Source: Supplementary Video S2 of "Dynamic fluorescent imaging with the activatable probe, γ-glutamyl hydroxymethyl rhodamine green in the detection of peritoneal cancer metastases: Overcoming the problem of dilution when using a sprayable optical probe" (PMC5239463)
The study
The authors spray the activatable probe gGlu-HMRG on tissue from nude mice carrying peritoneal implants of SHIN3-DsRed human ovarian cancer cells, and test whether dynamic imaging can separate probe signal from tissue autofluorescence at different probe concentrations. The probe yields the green fluorescent product HMRG when cut by γ-glutamyltranspeptidase (GGT), an enzyme that SHIN3 cells express highly.

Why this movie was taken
It is one of five movies of unprocessed images, one per concentration (2.5, 5, 10, 20 and 100 µM); this one is probably 5 µM. Small bowel, its mesentery and any tumour implants were removed together after euthanasia, laid on a non-fluorescent plate and sprayed with 100 µl of probe. Single panel, green channel only (excitation 450–490 nm, emission 511–551 nm, 50 ms exposure); green may be HMRG or autofluorescence. The DsRed tumour reference is not shown. One image every 30 s from 0 to 30 min; no scale bar.

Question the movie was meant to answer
Does green fluorescence change across the specimen after spraying, and if so where and when?

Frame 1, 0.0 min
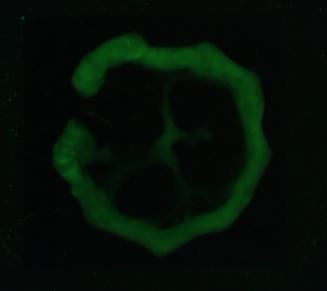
This is a loop of mouse small bowel, freshly removed and still attached to its mesentery, the thin fatty sheet that carries vessels to the gut and where peritoneal ovarian cancer often seeds. SHIN3 cells carry abundant GGT, whose catalytic site faces outward from the plasma membrane. The enzyme clips glutamate off gGlu-HMRG, and the almost non-fluorescent probe becomes HMRG, which from other work enters cells and collects largely in lysosomes [PMC6267600]. Any implants should therefore brighten over minutes as product accumulates, while autofluorescence should stay nearly level. Bowel is not enzyme-free: enterocytes carry GGT on their luminal brush border [PMC2361831], although sprayed probe meets mainly the outer serosa, except perhaps at the cut ends.

At time zero the bowel wall already emits a moderate signal along the loop, and the mesenteric strands emit much less, as expected for thinner tissue. The membrane between the strands is as dark as the bare plate, so no probe film is visible and this is probably a baseline taken before the spray. The signal is then autofluorescence, from flavins, connective tissue and perhaps gut contents. Crosswise bands near one cut end may be folded or contracted wall. No sharply brighter focus marks an implant; the thicker mesenteric junction could be fat, vessels or tumour, which this channel alone cannot distinguish.

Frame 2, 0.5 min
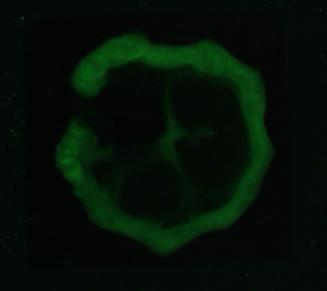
The probe solution has probably just reached the tissue. The thin membrane between the mesenteric strands was as dark as the bare plate at time zero and is now faintly but evenly lit, while the plate outside the loop has not changed. The bowel wall is also a few per cent brighter. So fast and diffuse a gain fits a wet film, through the weak fluorescence of intact probe or bowel light scattered in liquid, better than enzyme activity. No focus stands out; if GGT is already cutting probe, too little HMRG has built up to rise above autofluorescence, and this does not show that implants are absent.

The tissue's posture changed in the same half minute. Most of the loop shifted slightly sideways while its upper cut end moved less, and the mesenteric junction narrowed as it was drawn along. The spray probably pushed or floated the wet tissue. Weak contraction is also possible, because excised gut muscle can stay active for minutes, but no travelling constriction is visible. Local brightness differences along the wall partly follow its altered folds and position, so they are not evidence of probe activation.

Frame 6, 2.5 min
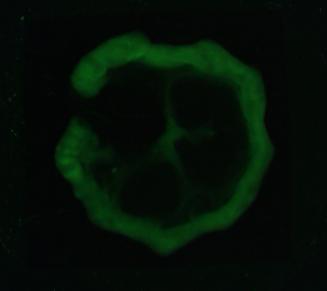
The first candidate for local probe activation has appeared: a tiny focus in the mesentery near the lower cut end of the bowel. It was not distinguishable at 0.5 min, became discernible around 2 min and remains at the same spot at 2.5 min, while the neighbouring bowel wall stays about level. That selective, delayed gain fits GGT on a small cluster of SHIN3 cells cutting probe faster than HMRG can diffuse away, since a small implant on thin, dim mesentery would need little product to stand out. The evidence is still weak: the focus is faint, and a particle or droplet settling there could look similar without the DsRed reference. Continued brightening in place would favour enzyme activity.

The mesenteric junction has broadened slightly and its lower part is a little easier to see, but tissue relaxing or spreading explains this as well as HMRG does. The bowel loop has otherwise almost stopped moving, and its steady signal still fits autofluorescence.

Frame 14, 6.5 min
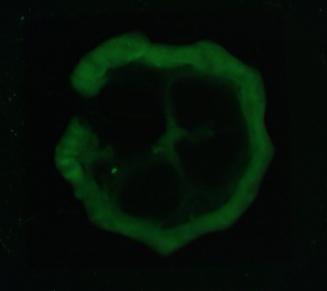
The mesenteric focus near the lower cut end is now behaving like a small GGT-rich implant that keeps converting probe. It brightens in place through the interval and by 6.5 min outshines the nearby bowel wall. A settled particle should hold a fixed brightness, so this steady gain strengthens the case for enzyme activity. The focus also stays compact, which suggests that HMRG is retained where it forms, probably inside the cells, rather than washing out into the liquid film.

A second site is switching on at the lower edge of the mesenteric junction, on the side facing the first focus. Faint spots emerge there from about 3 to 4 min and form a small, irregular patch by 6.5 min. Its later, weaker signal could mean fewer cells, less GGT or poorer probe access. The rest of the junction and the bowel stay nearly level, as expected if autofluorescence dominates there. Both sites are probably SHIN3 deposits, though DsRed would be needed to confirm this.

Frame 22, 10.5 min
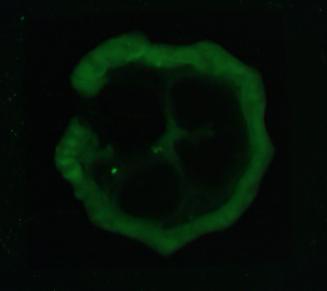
Both mesenteric sites are still converting probe, and the first focus remains the faster. Its signal rises by about 40% between 6.5 and 10.5 min and it now outshines even the brightest folds of the bowel wall. At the lower edge of the junction, the irregular patch gains about 30% from a much weaker start, so the first focus is pulling further ahead. The patch has resolved into two or three bright points, which suggests several small clusters of GGT-rich cells rather than one continuous deposit. Neither site spreads, so HMRG is still accumulating where it forms faster than it escapes or bleaches.

A fainter point has become discernible on the mesenteric border of the upper bowel: it is barely visible at 6.5 min and separates from the wall by about 8 to 9 min. It could be a third tiny implant, but it is still weak against the wall beside it. The tip of the small tissue tag beside the lower cut end has also begun a slight rise. Most of the bowel and mesentery stay nearly level, so strong activation remains confined to small sites rather than following general probe wetting.

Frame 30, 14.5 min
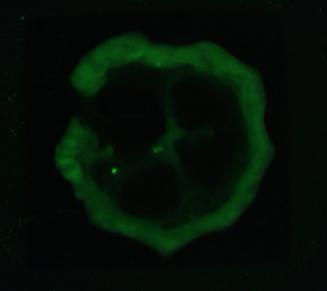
Probe conversion continues at every site. The first focus has slowed to about half its earlier rate but still adds slightly more signal than any other, rising about 15% between 10.5 and 14.5 min. Its HMRG is moving toward a balance between production and loss, perhaps because nearby probe is running low, although self-quenching of concentrated HMRG or bleaching could also slow the gain. The junction clusters keep their earlier pace and gain over 20%. If the shared probe film were simply exhausted, both sites should slow together, so the difference points to local conditions such as enzyme amount or access.

The tip of the tissue tag beside the lower cut end has become a new site: it is distinct by 14.5 min, about a quarter brighter than at 10.5 min, and its rate is increasing. The point on the mesenteric border of the upper bowel is now a more convincing candidate too, brighter while the wall around it stays level and still, which a fold or fat alone would not easily explain. Tiny SHIN3 deposits are plausible at both, but host GGT remains possible without DsRed. Elsewhere, most bowel and mesentery show no clear gain, still consistent with mainly autofluorescence.

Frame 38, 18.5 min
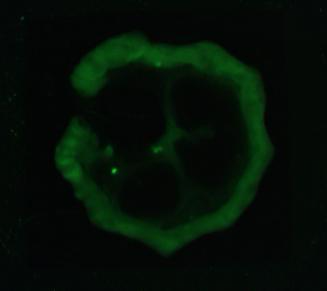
Probe conversion continues at all sites, and the later ones now match the first. Between 14.5 and 18.5 min the first focus gains about 10%, the junction clusters about 15% and the tip of the tissue tag beside the lower cut end nearly 30%, at similar absolute rates. The first focus is still slowing, while the junction clusters have hardly slowed and the tag is converting faster than before. Probe therefore still reaches active GGT at the later sites. The point on the upper mesenteric border also gains a little. All keep sharp outlines, which suggests that much of the product is retained, probably inside cells.

The tag's late rise could come from sparse SHIN3 cells or slow probe access, but also from host GGT or brush-border enzyme exposed at the cut. The folded bowel wall beside that cut end is brightening slowly too, with some folds roughly a tenth to a quarter above their level at 2.5 min. Some host brush-border activation is one explanation; wetting, drying or slight narrowing of the tissue are others. The rest of the bowel wall stays nearly level and still, so autofluorescence remains its likeliest source.

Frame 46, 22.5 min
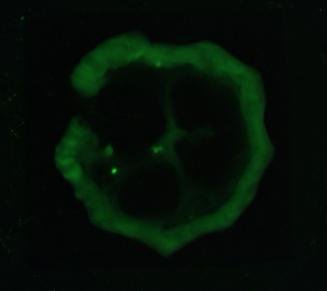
The sites are now out of step: the first focus is nearing a plateau while the tissue tag beside the lower cut end has become the fastest. Between 18.5 and 22.5 min the tag tip gains about a fifth and fills more evenly, the junction clusters gain about a tenth, and the first focus only about 5%. The point on the upper mesenteric border holds level. GGT at the tag and junction is therefore still making HMRG faster than it is lost. Continued gain there also argues against one specimen-wide exhaustion of probe as the reason the first focus slowed; local depletion, self-quenching or balanced loss fit better.

The tag's steady climb strengthens the case for a true late site, where probe may reach its enzyme slowly or GGT may be sparse; tumour and host enzyme remain indistinguishable here. All sites keep their outlines without a spreading halo, as expected for product trapped in or on the cells. Folds near the lower cut end continue to brighten slightly, but the bowel wall as a whole shows no widespread activation.

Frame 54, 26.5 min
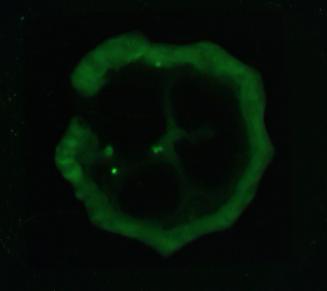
HMRG is still accumulating at the later sites. Between 22.5 and 26.5 min the tissue tag beside the lower cut end gains about 15%, as fast as in the preceding interval, and the junction clusters gain about 10%. The first focus rises only about 3% and the point on the upper mesenteric border barely changes, so these two are near their plateau, where any remaining cleavage roughly balances loss or both are slow. GGT at the tag and junction evidently still has both activity and probe.

All sites stay compact, without a visible halo. From other work, HMRG signal in SHIN3 cells more than halves within 10 min once the probe is removed [PMC5503628], so the held brightness here may depend on probe still in contact with the tissue as well as on retention, and the movie cannot show whether product sits in lysosomes. No new site appears, and most bowel wall and mesentery remain nearly level and still. Strong activation thus remains limited to the few sites already seen, which are probably tumour deposits; deposits with little GGT or poor probe access could still be missed.

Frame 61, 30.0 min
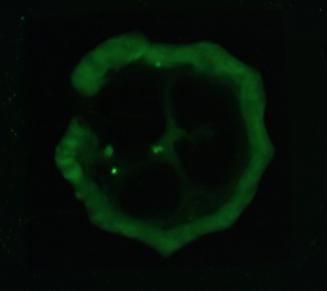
The specimen ends the half hour with HMRG still rising at two sites. Between 26.5 and 30 min the tissue tag beside the lower cut end and the junction clusters each gain about 7 to 8%, the tag at roughly half its earlier rate. The first focus adds only about 2% and the point on the upper mesenteric border is level, so only these two have reached a near-plateau. All keep sharp outlines.

Over the whole movie, GGT-dependent signal probably began at one mesenteric focus at about 2 min, then at the junction and upper border, and last at the tag. The first focus and upper point made half of their total gain by about 8 to 9 min, the junction clusters by about 13 min and the tag only by about 17 to 18 min. This stagger could reflect cell number, enzyme level or probe access. Most bowel wall changed little and its upper part dimmed slightly, but folds near the lower cut end crept up by about 10 to 30%, so low-level host activation there is not excluded. In other work, small intestine sprayed with this probe also rose slightly, but not significantly [PMC5617415]. The sites' steep, focal rise separates them from bowel background, but it cannot distinguish tumour GGT from host GGT; that needs the DsRed reference.

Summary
Excised mouse small bowel and mesentery were sprayed with gGlu-HMRG, which fluoresces once GGT cuts off its glutamate. The 0 min frame is probably a pre-spray baseline, with autofluorescent bowel and dimmer mesentery. By 0.5 min the tissue had shifted, and a faint, even glow on the thin mesentery marked the arrival of liquid; this glow faded slowly afterwards.

Conversion became visible at a mesenteric focus near the lower cut end at about 2 min, and this focus outshone even the brightest bowel folds by 7 min. Clusters at the mesenteric junction emerged from 3 to 4 min, a point on the upper mesenteric border by about 8 min, and the tip of a tissue tag beside the lower cut end from about 10 min. The first focus and the upper point were near a plateau by about 20 min; the junction clusters and the tag were still rising at 30 min. Sites stayed compact, suggesting retained HMRG. The sites are probably SHIN3 deposits, but this is unconfirmed.

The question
Fluorescence does change after spraying, strongly at only a few small sites, and the movie shows this clearly. The 0 min frame has no bright focus, and at 2.5 min only the first mesenteric focus is readily visible. By 14.5 min that focus, the junction clusters, the upper-border point and the tag tip stand out. From 14.5 to 30 min the tag's signal nearly doubles and the junction's rises by about half, while the first focus gains about a fifth. Most bowel wall and mesentery show little sustained gain, but folds near the lower cut end brighten by about 10 to 30%.

The movie only partly identifies the sources. Local, delayed brightening favours GGT cleavage over autofluorescence, but without DsRed it cannot separate tumour from host enzyme, or reveal missed implants.

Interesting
1. The sites follow different clocks. The first focus and upper point made half of their gain by 8 to 9 min, the junction by about 13 min and the tag by 17 to 18 min. Enzyme level, cell number or probe access could set the delay. The stagger is clear; its cause is not. DsRed imaging, then GGT staining of each site in sections, would test this.

2. The first focus levels off while the tag and junction keep rising, so the probe was not simply exhausted everywhere at once. Local probe depletion, GGT inactivation, self-quenching, bleaching or production balanced by loss remain possible at the first focus. I am fairly sure of the mismatch and unsure of its cause. Respraying at 20 min would test depletion; a GGT inhibitor added then would show whether cleavage continues, and shuttered illumination would test bleaching.

3. Folded wall near the lower cut end brightens slowly in place while the upper bowel wall dims slightly. Brush-border GGT reached through the cut end could explain the rise, but so could drying or narrowing of the tissue. Confidence is low, as the changes are small. Unsprayed loops kept moist, and sprayed loops with tied ends or a GGT inhibitor, would help.

